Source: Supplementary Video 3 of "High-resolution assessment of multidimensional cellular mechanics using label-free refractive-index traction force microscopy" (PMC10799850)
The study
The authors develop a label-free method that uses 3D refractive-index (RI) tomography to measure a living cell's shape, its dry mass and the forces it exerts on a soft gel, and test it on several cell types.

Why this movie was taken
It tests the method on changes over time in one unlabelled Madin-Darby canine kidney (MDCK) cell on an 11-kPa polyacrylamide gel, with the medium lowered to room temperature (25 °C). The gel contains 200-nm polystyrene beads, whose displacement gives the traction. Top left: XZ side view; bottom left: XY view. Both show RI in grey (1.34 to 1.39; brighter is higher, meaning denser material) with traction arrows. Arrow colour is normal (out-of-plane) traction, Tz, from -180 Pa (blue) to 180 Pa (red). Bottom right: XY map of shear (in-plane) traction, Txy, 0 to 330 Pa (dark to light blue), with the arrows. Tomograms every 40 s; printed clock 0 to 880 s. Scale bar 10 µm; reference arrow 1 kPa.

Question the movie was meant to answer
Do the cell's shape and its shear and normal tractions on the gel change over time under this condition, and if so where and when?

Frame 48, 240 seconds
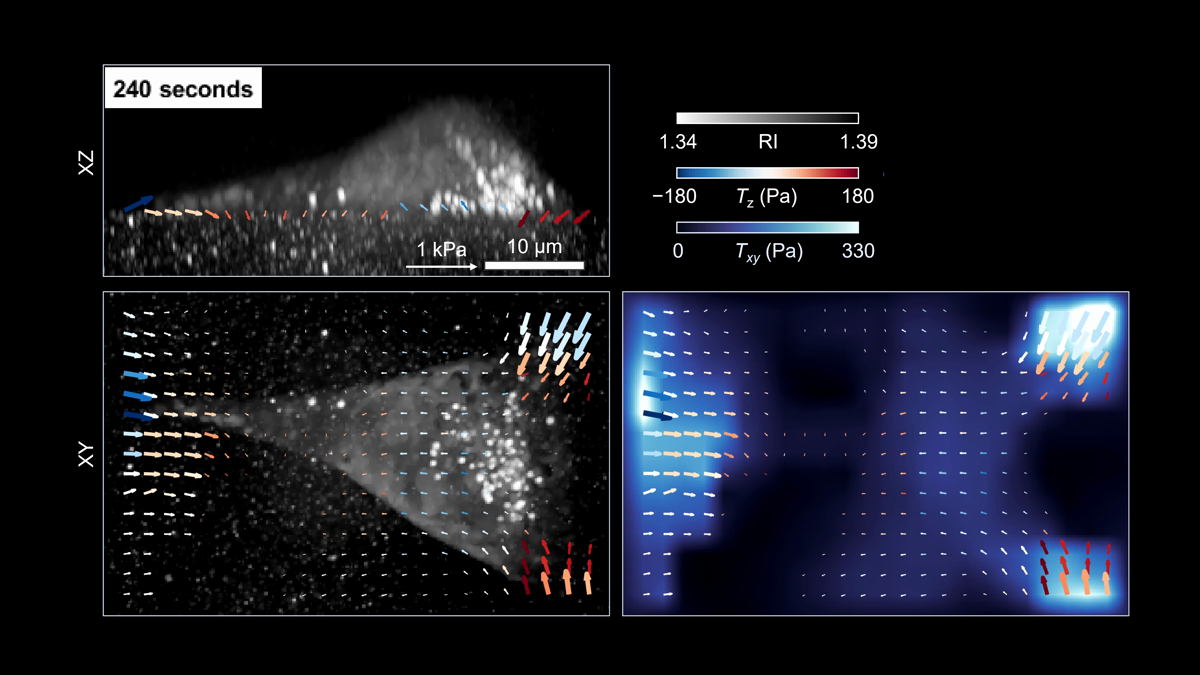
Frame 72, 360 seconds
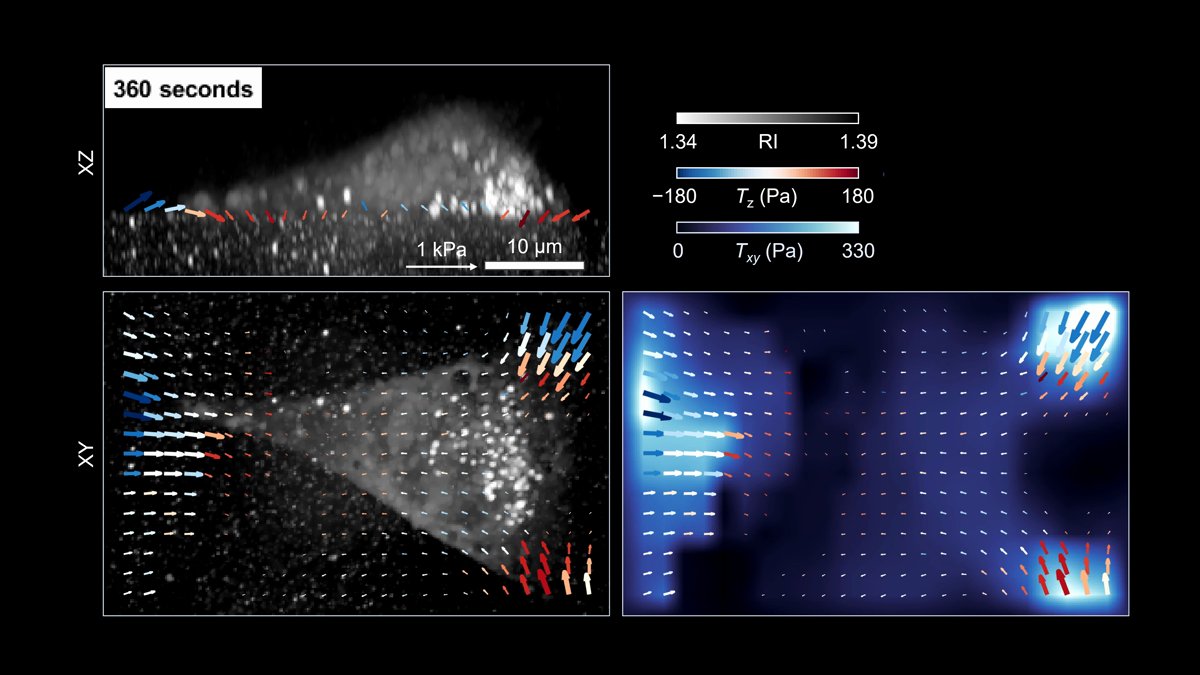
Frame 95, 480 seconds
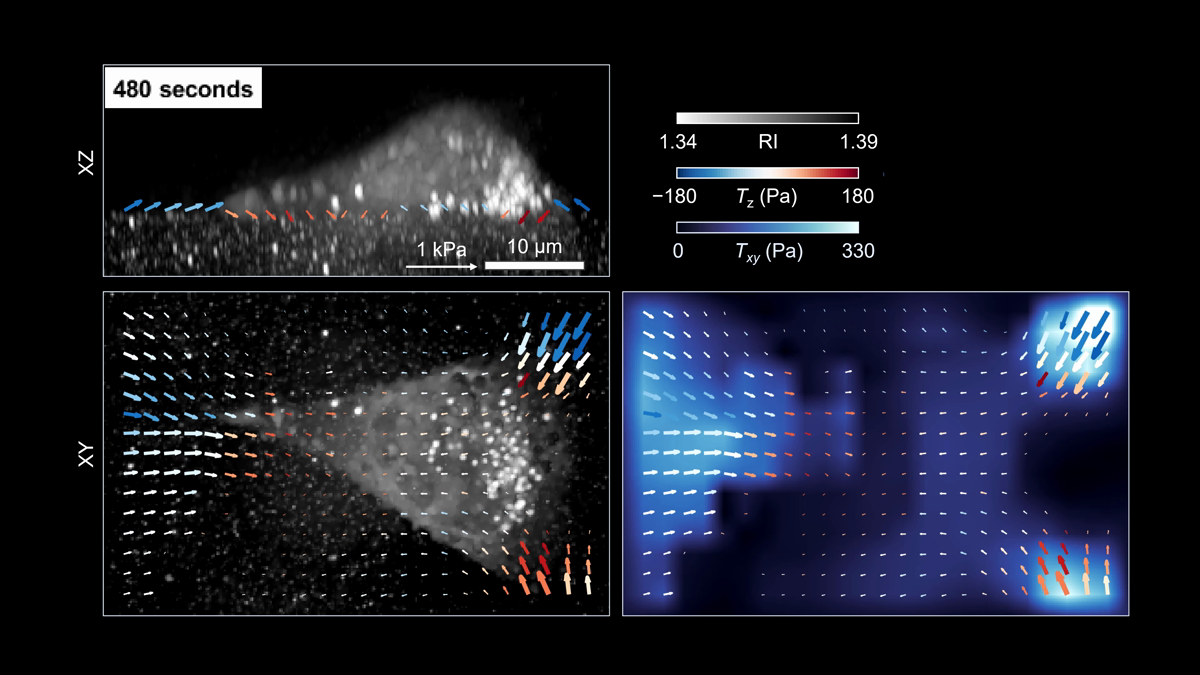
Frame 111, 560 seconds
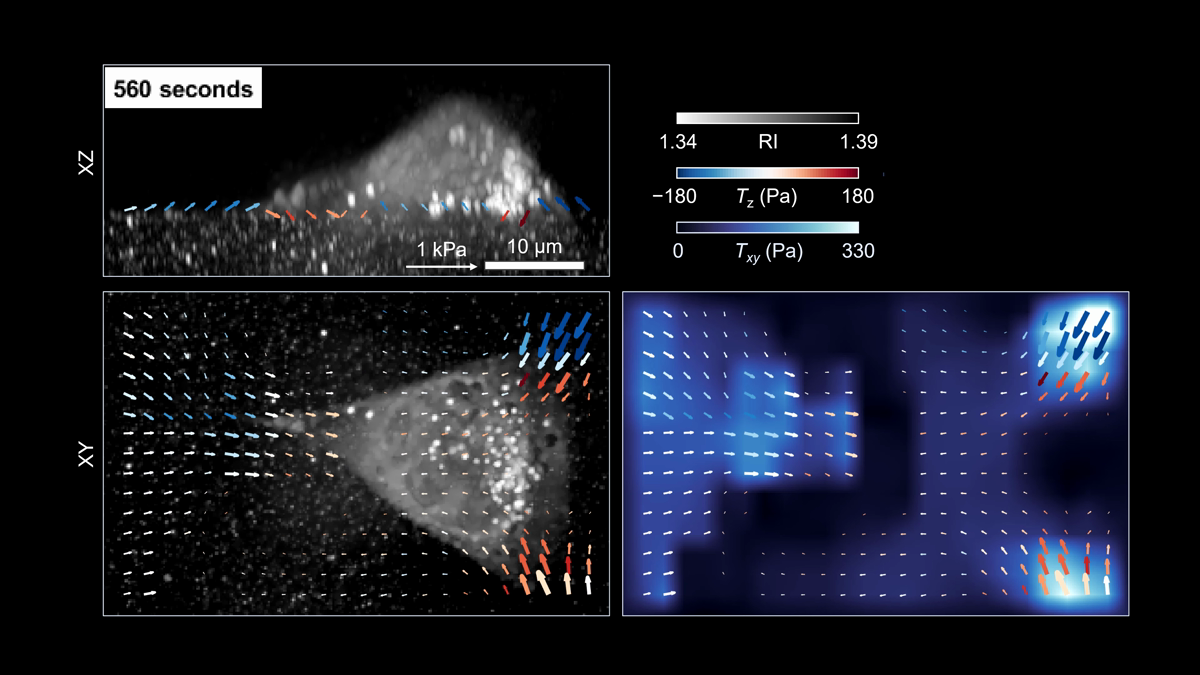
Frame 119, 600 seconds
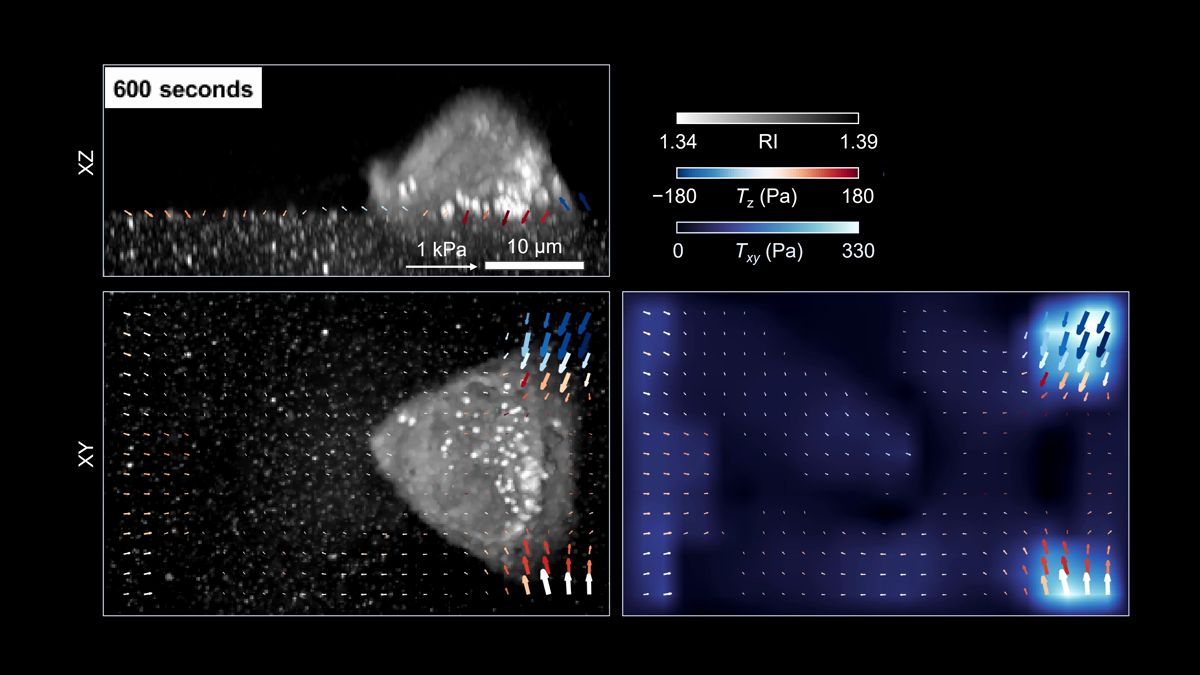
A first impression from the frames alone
Upward-pull/downward-push pair moves toward the body ahead of the visible tail edge, about 200 s before the tail snaps. Frames: upward pull spreads inward from 320 s. By 400 s its boundary with downward push has jumped under a tip that has hardly moved; the edge catches up by 480 s, both move inward to 560 s, and the tail is gone at 600 s. Known: retracting adhesions can slide or disassemble under tension. Inference: normal traction may mark peeling before shape does, as outer bonds fail and load those behind. Blocky force reconstruction limits the exact lead, and this is one cell.

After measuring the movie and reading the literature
Force reversal moves with tail, no lasting lead
In the one kidney cell filmed, the calculated border between upward pull and downward push moves inward with the retracting tail tip, with no sustained lead over it, although a brief lead at two time points cannot be excluded.

The evidence is one retraction in one cell; no other movie of the paper has one (0 of 4). Over about five minutes this MDCK cell draws in its tail, which lets go between 560 and 600 s. The first reader saw the border between upward pull and downward push move inward before the tip, and suggested that normal force reports peeling before shape.

The moving border is there. Upward pull ends 4-6 µm from the field border at 280-360 s, 9 µm at 400 s and 13 µm at 560 s, then vanishes. But the tip was not still: it moves from 5.3 µm at 280 s to 8.4 µm at 400 s and 14.1 µm at 560 s, starting at 320 s with the first spread of upward pull. The paper's thickness kymograph also shows retraction before the 480 s given in its text.

The border lies at least 1.3 µm inside the tip in 4 of 8 tomograms and level with it in the last three. I simulated forces either locked to the measured tip or leading by 40 s. The demeaned lag test found the planted lead in 45 of 50 runs and falsely reported one in 1 of 50 locked runs. The movie does not show a lead by this test, and its offsets at 480-560 s (-0.2 to 0 µm) are far from the 2.4-3.0 µm a lead would give. One result goes the other way: offsets as large as those at 400 and 440 s together occurred in 1 of 50 locked runs and 12 of 50 leading runs. The faintest XY outline would also enlarge the offset. A brief lead of about one grid node is therefore not excluded.

Mechanism is untested. Displacements come from 11.7 µm subsets on a 2 µm grid, with an inversion that favours flat blocks, and upward pull covers 12 µm of vacated gel at 560 s with no strand visible. In my own code shear alone could mimic a moving pair, but only when depth was assigned to the surface, and more weakly than in the movie. So I do not call the pair itself an artefact.

The paper already reports upward distal and downward proximal traction at cell ends, including this cell. Traction rising before adhesions slide is known from labelled adhesions on pillars (PMC11217342).

Verdict: the pair moves with the tip; a sustained lead and the peeling interpretation are not supported. Labelled adhesions, faster tomograms and the authors' raw displacements would settle the brief offset.

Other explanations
1. Tz pair partly leaks from shear (about 35% that it supplies most of the moving pattern). For: shear with no normal force, averaged over the subset and inverted as if at the surface, gave a false pair that followed the tip and spread over bare gel; at 560 s the movie shows -50 to -130 Pa over 12 µm of vacated gel. Against: no such pair when depth was assigned as 5.85 µm; simulated Tz (about -33 to +43 Pa) was smaller than the movie's. The authors fit two depth layers, which may reduce leakage. My code is not theirs, so this is untested on their data.
2. Real peeling with a brief normal-force lead at 400-440 s (about 12%). For: joint offset rare without lead (1 of 50 against 12 of 50). Against: the lag test and the last three offsets; no adhesion label; one cell.
3. Unseen retraction fibres hold the vacated gel (about 20%, compatible with the best explanation). For: left-side traction collapses at 600 s. Against: none seen at gain 4; traction extends well off the tail axis.
4. Field border: the tail starts about 5 µm from the border, less than half a subset, so the outer nodes are poorly constrained. The locked simulation also gives its largest offsets there (1.4-1.7 µm at the first position). Cannot alone carry the boundary to 14 µm.

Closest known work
PMC10799850 (opened; source and nearest): same up/down normal traction pair at cell ends, including this cell. Left over as new: only that the displayed pair stays with the tip during 320-560 s, in one cell and not separated from reconstruction effects.
PMC11217342 (opened by passages): local traction rise precedes focal adhesion sliding and disassembly after KANK1 activation. Same idea of force before movement; differs in micropillar force, optogenetic trigger and labelled single adhesions.
PMC3762859 (opened by passages): 3D traction including out-of-plane stress; a method and substrate-thickness study, no tail retraction in the passages read.
PMC12494029 (not opened; abstract opening only): oscillating traction and FAK activity before adhesion disassembly.
The paper the source cites for rotational moments (its ref. 24) was not found in the open collection.

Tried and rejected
First submission called the finding an artefact; withdrawn, because shear leakage is shown only in my synthetic code under one depth assumption. It also gave only part of the lag result; raw misfits are now included. Colour decoding failed once, fixed in a check. XY crossings are noisy. First simulation was noise-dominated and was rerun at higher force. Null and planted-lead runs used 25 noise seeds for each of two force models, surface inversion only. No fibres seen.

